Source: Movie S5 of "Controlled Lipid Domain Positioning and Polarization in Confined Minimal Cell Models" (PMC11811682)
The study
The authors use giant unilamellar vesicles (GUVs), cell-sized lipid membrane spheres without living cells, as minimal cell models. They confine them in microfluidic devices and test how confinement affects membrane lipid domains.

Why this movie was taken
It extends work in straight channels to another geometry. GUVs (DPPC/DOPC/cholesterol, probably 30/45/25 mol %) were heated to about 50 °C, above the lipid mixing temperature, loaded into a 30 µm-high chamber with a square array of 50 µm-wide pillars, then left to cool to room temperature without flow. The pillars carry no dye. Red is Rhodamine-DHPE, which prefers the liquid-disordered (Ld) phase; blue (cyan in the frames) is NBD-PE, which enters both phases and is used to show the liquid-ordered (Lo) phase. Single merged panel, fluorescence microscopy, one frame every 30 s for 1 h; clock printed. Scale bar 50 µm.

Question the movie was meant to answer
How are the two lipid phases distributed over time in GUVs among the pillars, and does this differ between GUVs deformed by pillars and those that are not?

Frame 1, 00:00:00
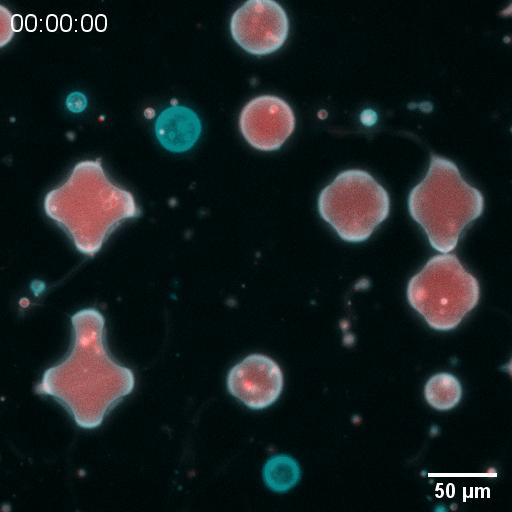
These giant vesicles are cell-free membrane bags of saturated DPPC, unsaturated DOPC and cholesterol. Above the mixing temperature the lipids form one fluid bilayer. On cooling, DPPC and cholesterol typically pack into Lo domains, leaving a DOPC-rich Ld phase, and line tension drives like domains to merge. The experiment asks whether squeezing between ceiling, floor and pillars biases where each phase settles, perhaps because the phases differ in bending stiffness.

The largest vesicles are already moulded by the undyed pillars, whose positions show as concave flanks between four lobes; one at lower left pushes a longer lobe into a neighbouring gap. Round vesicles about 40 µm across have escaped strong indentation but must be flattened by the 30 µm chamber, whereas one of about 26 µm could remain spherical.

Rhodamine-DHPE covers the broad faces fairly evenly, while NBD-PE is relatively stronger at the rims, especially the lobe tips. No sharply bounded domains are resolved, so the membranes are probably mixed or only beginning to separate. The rim contrast alone cannot prove Lo enrichment, since side walls are viewed edge-on and rhodamine can quench nearby NBD. A few vesicles show almost only NBD, suggesting that composition or dye content varies; bright internal spots are probably enclosed vesicles or lipid clumps.

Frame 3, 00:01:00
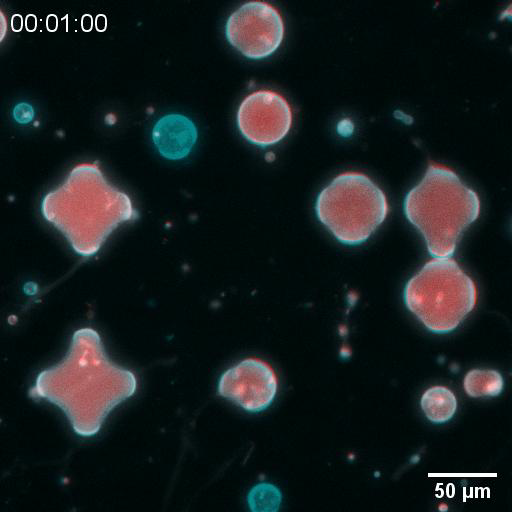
The pillar-moulded vesicles are settling into their gaps, while their lipids probably still form one mixed membrane. Within a minute the lower-left vesicle draws back its long lobe, shortening from about 88 to 80 µm, while its other lobes advance and it widens from about 72 to 79 µm, giving a nearly symmetric four-pointed star. Its fluid membrane and contents have probably shifted toward a less strained shape, helped by membrane tension or slight residual drift. In the touching pair, the upper vesicle presses its lower lobe against its neighbour.

Several lobe tips carry paler caps with clearer inner edges, most obviously in the lower vesicle of that pair. Rhodamine stays bright at these tips too, so free side walls seen edge-on explain the caps better than Lo membrane, which should exclude this dye. The faces carry no domains. The opposing NBD and rhodamine fringes are best read as motion between channel exposures. Among rounder vesicles, the topmost and lower-middle ones look patchy without a consistent pattern, while another keeps an even rhodamine-rich face.

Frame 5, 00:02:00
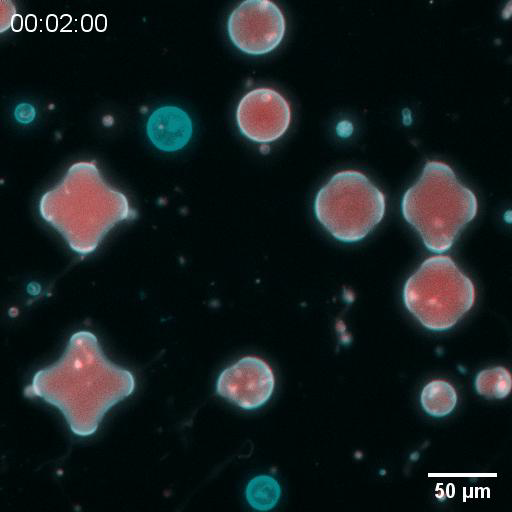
The trapped vesicles are still relaxing into their gaps, now more slowly. In the touching pair, the upper vesicle draws back and widens its lower lobe while its pointed upper end fills into a rounder lobe. The two begin to part, so their contact caused neither fusion nor lasting adhesion. The lower-left star shortens its once-long lobe by about 2 µm more, nearing a shape in which tension and pillar contacts balance.

Pale caps persist at the lobes of the pillar-moulded vesicles, and rhodamine still dominates their broad faces. The caps follow the lobes through these shape changes, as edge-on side walls would do; early Lo membrane gathering there is possible, but rhodamine is not excluded from the tips. The two central upper round vesicles have fairly even rims without matching caps, as unindented side walls should. Smaller vesicles, including the paired one at lower right, keep drifting, while the pillars hold the deformed vesicles nearly in place.

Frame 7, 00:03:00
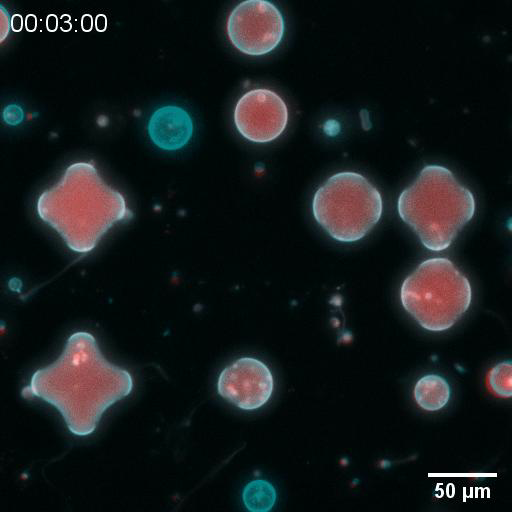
The trapped vesicles are close to mechanical balance, and only the upper vesicle of the former touching pair still relaxes clearly. It shortens slightly along its long axis, from about 59 to 58 µm between its rims, evening out its four lobes and widening the gap to its neighbour. Both stars keep their size; the small sideways shift shared by the trapped vesicles is probably stage drift.

Pale caps remain at the lobes, and those on the lower vesicle of the pair keep a fairly clear inner edge. The channel fringes there have mostly vanished, so motion cannot explain the caps. Both dyes are brighter at the lobes than along the pillar-side flanks, rhodamine by roughly 20 to 45 %, so the caps most likely show free side walls edge-on; Lo membrane would instead lose rhodamine. The upper central round vesicle keeps an even rim.

The lower-middle vesicle and the small one at lower right stay patchy; their rhodamine-rich spots rearrange, as enclosed vesicles or lipid clumps could. Small free vesicles keep drifting, and thin threads, probably lipid tubes, bend or straighten with residual flow.

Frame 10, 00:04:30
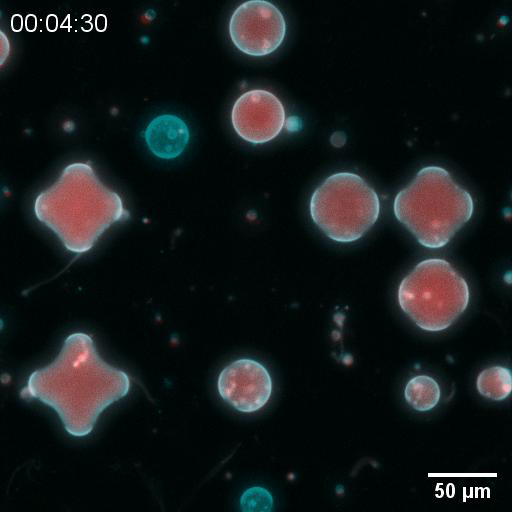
The trapped vesicles have nearly reached mechanical balance. The upper one of the former pair shortens from about 58 to 56 µm between its rims while widening by 1 to 2 µm, which leaves four similar lobes. Both stars hold their size, so their membrane tension and the pillar contacts probably now balance.

Pale caps stay at the lobes without clear growth, and rhodamine still fills the faces. No domain forms or merges anywhere on these smooth faces, and both dyes remain bright at the lobe tips, so the membranes are probably still mixed and the caps an edge-on effect. The upper central round vesicle still has an even rim.

In the lower-middle and topmost round vesicles, rhodamine-rich patches shift without a fixed location, as enclosed vesicles or lipid clumps could. A small NBD-rich vesicle drifts against the upper central one without visible fusion. Nearby, a rod-like object turns into a disc, probably a flattened, deflated vesicle tumbling from edge-on to face-on.

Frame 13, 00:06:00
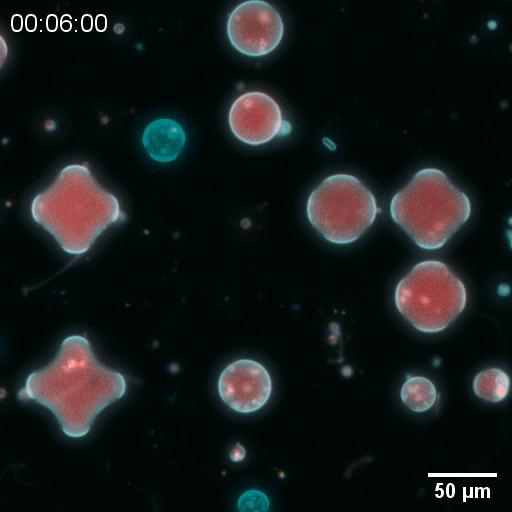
The trapped vesicles now sit close to mechanical balance: the upper one of the former pair gains four even lobes as it shortens by a last 1 to 2 µm, and both stars hold their shape. Pale caps persist at the lobes without clear growth. Across the face of the lower-left star, faint diagonal bands appear at about 5:30, with a dim patch toward its right lobe. Both dyes brighten along the bright stripe and both dim in the patch. An Lo domain should lose mainly rhodamine, so a fold, an attached layer of membrane or an object above or below the face is likelier than a first domain.

The small vesicle at the lower right edge shows a pale, NBD-rich region beside rhodamine-rich membrane. This could be a separated domain, but an enclosed vesicle would look the same. In the lower-middle vesicle, rhodamine-rich spots keep rearranging.

The small NBD-rich vesicle now overlaps the upper central one yet keeps its own dye, so no fusion is evident. The disc nearby turns into a hollow rod of similar length, which strengthens the tumbling, flattened-vesicle reading.

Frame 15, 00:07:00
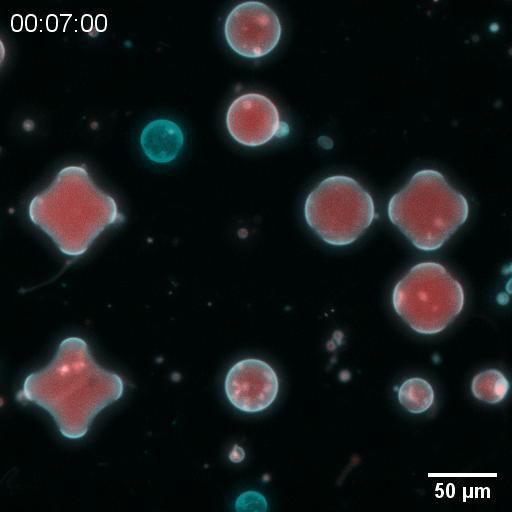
The trapped vesicles stay at mechanical balance, and their lipid pattern barely changes: the pale lobe rims hold without measurable growth, and rhodamine-rich membrane still fills smooth faces. In the lower-left star, the faint diagonal bands and the dim patch near the right lobe keep their place for the whole minute while the bright spots beside them rearrange. A passing thread is therefore less likely, and because both dyes vary together there, a fold or an extra layer of membrane fits better than an Lo stripe.

The lower-middle round vesicle slides about 6–7 µm relative to the trapped ones, showing that no pillar holds it. Its rhodamine-rich spots reshuffle within 30 s and do not settle at any site, which fits enclosed vesicles or loose lipid clumps.

In the small vesicle at the right edge, the pale region changes within 30 s to a ring-like form and then to a compact bright spot, which favours an enclosed vesicle over a membrane domain. The small NBD-rich vesicle keeps its position against the upper central one, probably adhering without fusing. The rod returns to a disc, again consistent with tumbling.

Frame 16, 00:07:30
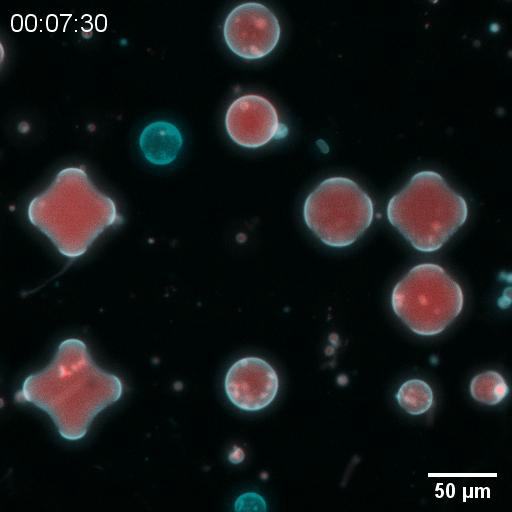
The trapped vesicles remain at mechanical balance, with no measurable change in shape or rim pattern over these 30 s. Their lobes stay brighter than the flanks pressed against pillars, and the least indented trapped vesicle, almost round, also has four pale arcs facing the gaps, while the upper central free vesicle keeps an even rim. Pillar contact therefore changes how the side walls appear. It does not yet show lipid sorting: rhodamine, which Lo membrane should exclude, is brighter at the lobes too, and the balance of the two dyes differs little between lobes and flanks. Different wall profiles at free lobes and pillars probably explain the pattern.

The lower-middle vesicle shifts about 2 µm relative to the trapped ones, and its rhodamine-rich patches reshuffle again without settling. The bright spot in the small right-edge vesicle stays compact, which suits an enclosed vesicle. In the lower-left star, the diagonal bands hold while the spots beside them rearrange, so the two are probably separate structures.

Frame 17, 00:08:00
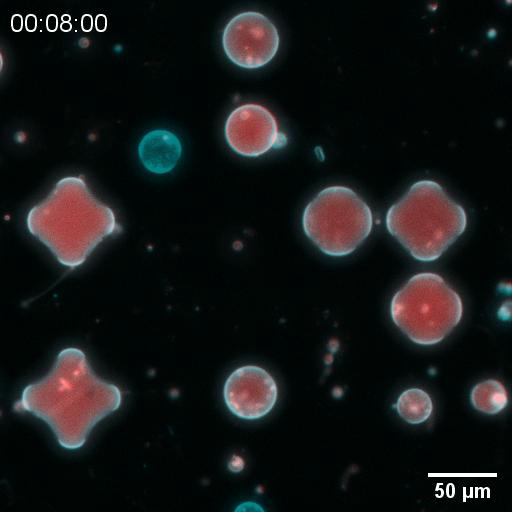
The trapped vesicles stay at mechanical balance, and their pale lobe rims neither grow nor spread. Trapped and free vesicles all move together by about 6–7 µm, most simply a stage shift, so the pillars and lobes have not changed position relative to each other. The upper central vesicle keeps its even rim, and the trapped faces stay smooth, so no phase separation is visible yet.

Rearrangement continues inside several vesicles. In the lower-left star, the rhodamine-bright spots regroup while the diagonal bands beside them hold. The lower-middle vesicle and its small neighbour to the right reshuffle their patches again, without a preferred site, as enclosed vesicles or lipid clumps could. In the right-edge vesicle, the compact spot now sits within a broader pale area, which an enclosed vesicle moving through focus could explain, though a membrane domain is not excluded.

The small NBD-rich vesicle moves with the upper central one while keeping its own dye, which supports adhesion without fusion. The tumbling disc again turns nearly edge-on.

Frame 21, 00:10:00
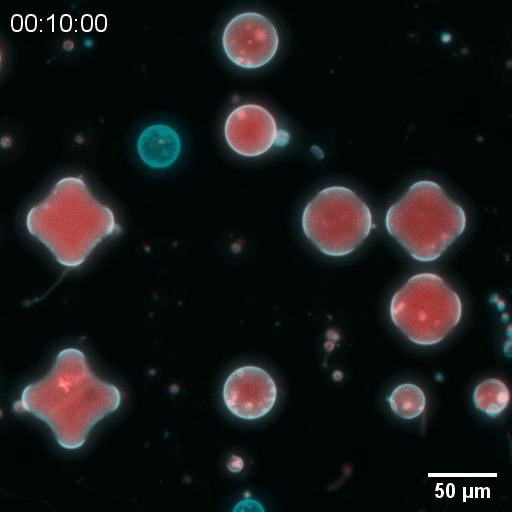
The trapped vesicles stay at mechanical balance for these two minutes. Their faces remain smooth and the pale lobe rims keep both dyes, so the membranes are probably still mixed.

The clearest change is in the right-edge vesicle: its compact bright spot gives way to two rounded bodies side by side, the lower one NBD-rimmed. This favours enclosed or attached vesicles moving through focus over a membrane domain. In the lower-left star, the rhodamine-bright spots gather into a tighter cluster while the diagonal bands stay put. The lower-middle vesicle still reshuffles bright patches near its rim, as enclosed vesicles or lipid clumps could.

The small lower-right vesicle drifts about 6 µm relative to the trapped ones. The small NBD-rich vesicle shifts outward from overlapping the upper central one to just touching it, which confirms no fusion but leaves adhesion uncertain; they may merely have overlapped at different heights.

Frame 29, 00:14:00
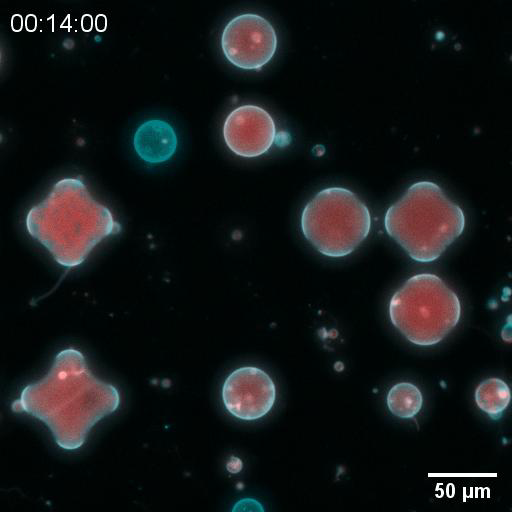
The upper-left star now separates into two phases across its face, the first clear domain formation. From about 11:00 its smooth rhodamine layer turns mottled with small rhodamine-poor specks, plain across the face by 12:00 and still strengthening. These are probably new Lo domains excluding the dye as the membrane cools through its mixing temperature. At the same time, distinct rhodamine-poor patches appear in its lobes, most clearly the side ones, where rhodamine retreats behind a rounded border. Edge-on brightness cannot explain this loss of rhodamine, so Lo membrane is probably collecting in the lobes, by merging specks or direct lipid recruitment; neither is resolved.

The other trapped vesicles keep their shapes, smooth faces and pale rims, perhaps because their composition gives a lower mixing temperature. The upper central vesicle keeps its even rim.

In the lower-left star, the rhodamine-bright cluster condenses into one round spot with a short thread, probably collapsed lipid. The diagonal bands persist and vary in both dyes, which favours folds or an extra membrane layer over an Lo stripe.

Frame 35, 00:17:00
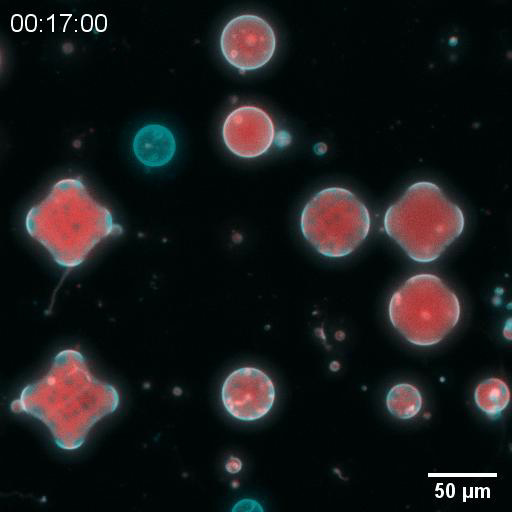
Phase separation is spreading from vesicle to vesicle as the chamber cools. In the lower-left star, faint rhodamine-poor specks appear at about 14:30 and become distinct spots by 15:00–15:30, probably Lo domains excluding the dye. They form all over the face, not only along the old diagonal stripe, which stays bright between them and so remains best read as a fold or extra membrane. The nearly round trapped vesicle stays smooth until about 16:00, mottles by 16:30 and at 17:00 carries dark spots, with NBD-rich patches along its rim.

In the upper-left star, the fine specks become fewer and larger, as expected if line tension drives domains to merge, though no single merger is resolved. Both stars now have NBD-rich, rhodamine-poor membrane in their lobes with sharper inner borders, strengthening the case for Lo gathering there.

The other two trapped vesicles and the upper central free one remain smooth, so pillar deformation alone does not set when demixing starts; composition differences probably matter. Free vesicles separate too: the small lower-right one turns patchy by 16:30 and the lower-middle one by 17:00, without lobe-like caps.

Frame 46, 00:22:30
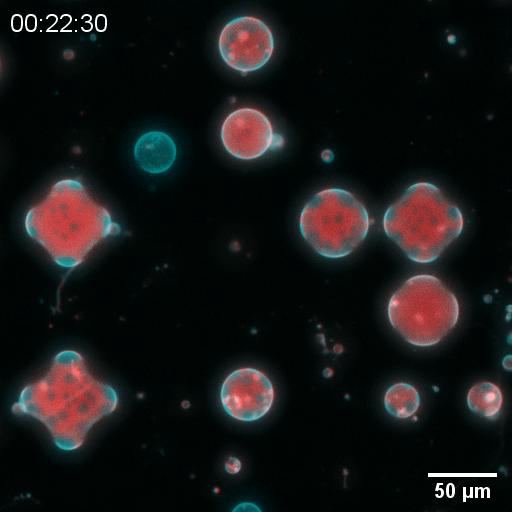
Demixing has reached further vesicles. The upper one of the former pair stays smooth until about 18:30, mottles by 19:30, and by 20:30 its lobes carry rhodamine-poor patches; the face mottling becomes distinct spots by 21:30. These are probably Lo domains. They become largest in the lobes, which fits preferential collection or growth there.

The older domains are coarsening. In the lower-left star, NBD-rich patches now fill the lobe ends as sharply bordered caps, while several Lo spots persist on its face. The upper-left star keeps about eight face spots, which suggests that Lo membrane has moved into its caps, although no mergers are resolved. The nearly round trapped vesicle sorts less neatly: large patches gather at its pillar-facing diagonals as well as along its gap-facing arcs.

Free vesicles demix in the same minutes: the topmost one by about 18:00, and the upper central one begins with faint specks at about 20:00. Pillar contact is therefore not needed for separation. The topmost vesicle's patches shift and lack fourfold order, which supports pillar-guided sorting. The pair's lower vesicle remains smooth, with rims in which both dyes stay bright.

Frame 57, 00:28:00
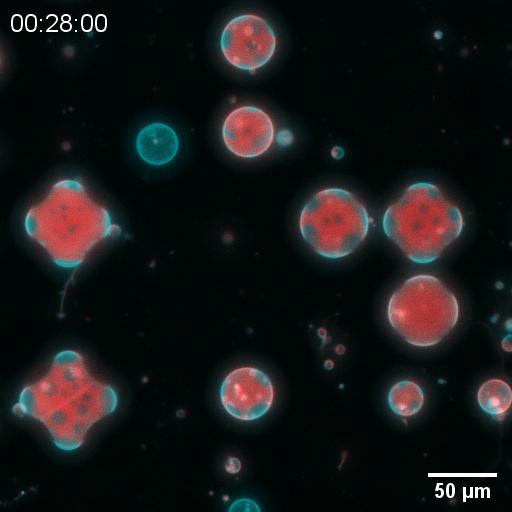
The caps in the stars are closing over whole lobes. In the lower-left star at about 24:30–25:30 and in the upper-left star at about 26:00–28:00, the lower and right caps lose the rhodamine-bright rim at their tips, and rhodamine retreats behind a straighter border across the lobe. Lo membrane has probably spread down the side wall, so that it now fills these lobes from one face to the other and shares a shorter border with Ld.

Older domains also coarsen elsewhere. In the pair's upper vesicle, the mottling clears into about six face spots while the lobe caps sharpen. The lower-left star carries larger face spots. The upper-left star keeps a cluster of about eight small spots, so not all Lo domains reach the lobes quickly, perhaps because domains repel or diffuse slowly.

The upper central free vesicle turns from faintly speckled to plainly patchy. In the nearly round trapped vesicle, several large patches lie on the pillar-facing diagonals, so weak indentation probably gives weak sorting. Free vesicles develop larger patches without fourfold order. The pair's lower vesicle remains smooth.

The small NBD-rich vesicle comes clear of the upper central one, arguing against firm adhesion.

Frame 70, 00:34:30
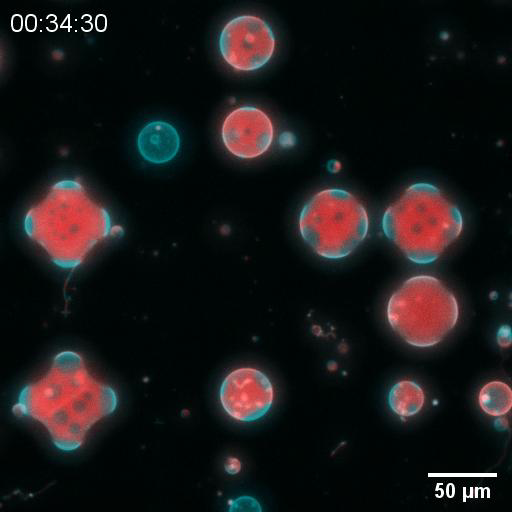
Demixing has passed its onset in most vesicles, and the membranes are now coarsening by visible mergers. In the lower-left star, the Lo spot below the upper lobe drifts into that lobe's cap: it touches at about 29:30 and is absorbed by about 31:00, leaving a deeper cap. This is direct evidence that Lo membrane reaches a lobe by domain fusion, as line tension would drive. In the pair's upper vesicle, about six small face spots give way to about four clearer ones. The other caps hold their place, so Lo membrane in the lobes looks stable.

Face spots still persist in both stars. In the nearly round trapped vesicle, two neighbouring spots move apart instead of fusing, one heading for the left rim; its large rim patches still lie partly on the pillar-facing diagonals.

The lower-middle free vesicle consolidates Lo membrane into a broad patch on one side, and the upper central one keeps a few unevenly placed patches. Both coarsen without fourfold order, which strengthens the case that pillars direct placement. The pair's lower vesicle stays smooth.

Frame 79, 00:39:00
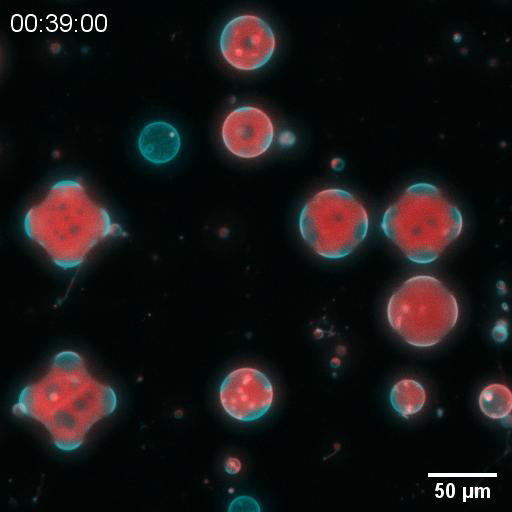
The Lo domains keep joining one another and the lobe caps. In the lower-left star, two spots near the lower lobe close in, touch by 38:30 and are one elongated spot at 39:00, the expected outcome of fusion driven by line tension. In the pair's upper vesicle, the top face spot moves outward, reaches the upper cap at about 37:00 and is gone by 37:30, so this Lo membrane joined the lobe. In the upper-left star, the upper and left caps lose their rhodamine-bright rims at about 38:00, leaving every lobe closed by a cap with a straight border; its eight or so face spots remain apart.

The nearly round trapped vesicle now carries one main face spot, because the other has drifted to the left rim. Its lower-left patch is sliding off the pillar-facing diagonal toward the left gap, so weak indentation may sort Lo membrane slowly.

The upper central free vesicle coarsens too, but in the opposite place: its left patch slides inward and merges with a small central spot at about 37:00–38:00, making one large mid-face spot. The pair's lower vesicle remains smooth.

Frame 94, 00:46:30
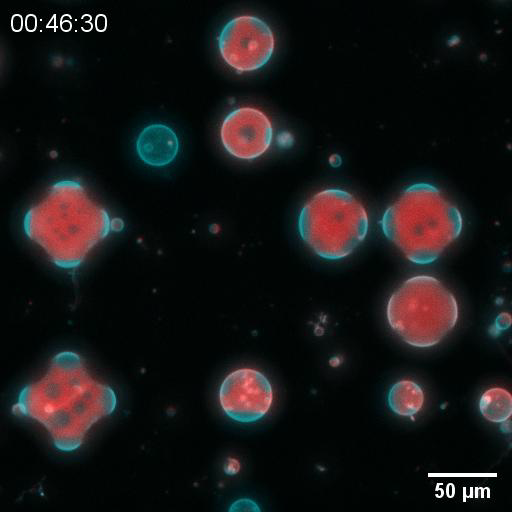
Coarsening has slowed, and the Lo membrane is settling into positions that depend on each vesicle's shape. In the nearly round trapped vesicle, the left patch has moved into the left gap by about 41:00 and forms one continuous cap there, and a compact patch sits in the right gap. This supports slow rather than absent sorting under weak indentation, although a separate patch stays on the lower-right, pillar-facing diagonal.

Both stars keep their lobe caps. In the pair's upper vesicle, the upper cap closes at about 45:00, losing the rhodamine-bright rim at its tip and gaining a straight border, while two face spots stay close together without fusing. The lower-left star also keeps its large spots on either side of the bright diagonal fold. In the upper-left star, about eight small spots become seven, so its hindered coarsening continues slowly.

The lower-middle free vesicle broadens one Lo cap with a nearly straight border, probably by gathering smaller patches. The upper central vesicle keeps its spot at the centre of the face while its rim patches shift, so Lo membrane stays mobile along a rim that no pillar guides. The pair's lower vesicle remains smooth, perhaps because its composition mixes at this temperature.

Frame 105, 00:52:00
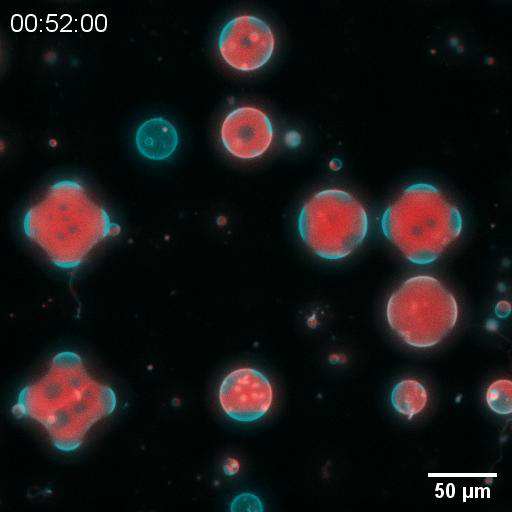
Face spots have nearly stopped merging in the strongly indented vesicles, but Lo membrane is still closing over lobes. In the pair's upper vesicle, two neighbouring patches in the right lobe fuse into one at about 47:00, and by about 51:00 the left cap loses its rhodamine-bright rim. Its two face spots stay close together, so repulsion or slow diffusion probably still delays merging. Both stars keep their caps, and the upper-left one is down to about six face spots.

In the nearly round trapped vesicle, the last face spot leaves the middle at about 47:30, drifts to the upper-right rim and joins the upper patch by about 51:00, a visible route from face to rim. Meanwhile the compact patch in the right gap thins out along the side wall, while a separate patch keeps its place on the lower-right, pillar-facing diagonal. Shallow indentation thus holds most but not all Lo membrane in the gaps.

Among free vesicles, the topmost one shifts Lo membrane toward its upper left, and the small lower-right one shows a broader Lo side, through coarsening or rotation. The upper central one keeps its mid-face spot. The pair's lower vesicle remains smooth.

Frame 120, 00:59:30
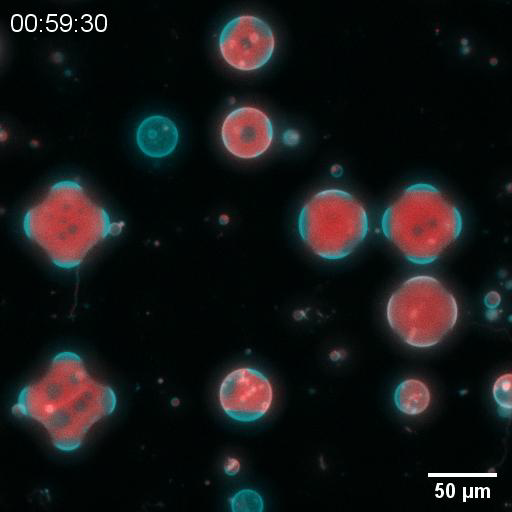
The lobe caps finish closing in the strongly indented vesicles. In the pair's upper vesicle, the lower and right caps lose their rhodamine-bright rims by about 55:00 and come to look narrower, with straight borders, probably because the Lo membrane now spans the whole side wall instead of lying on one face. The upper cap of the lower-left star does the same at about 57:00–58:00. Each of these vesicles now has Lo membrane in all four lobes and an eight-sided Ld face. A straight border across a lobe is short, so line tension probably favours this arrangement.

The face spots of these vesicles remain unmerged, so full separation is still delayed. In the nearly round trapped vesicle, all four gaps hold NBD-rich membrane, but a rhodamine-poor patch stays on the lower-right, pillar-facing diagonal throughout, as weak guidance by shallow indentation would allow.

Free vesicles remain demixed without fourfold order, including the lower-middle one with its broad one-sided cap. The pair's lower vesicle stays smooth, with only pale rims at its lobes, so shape alone does not produce the strong caps.

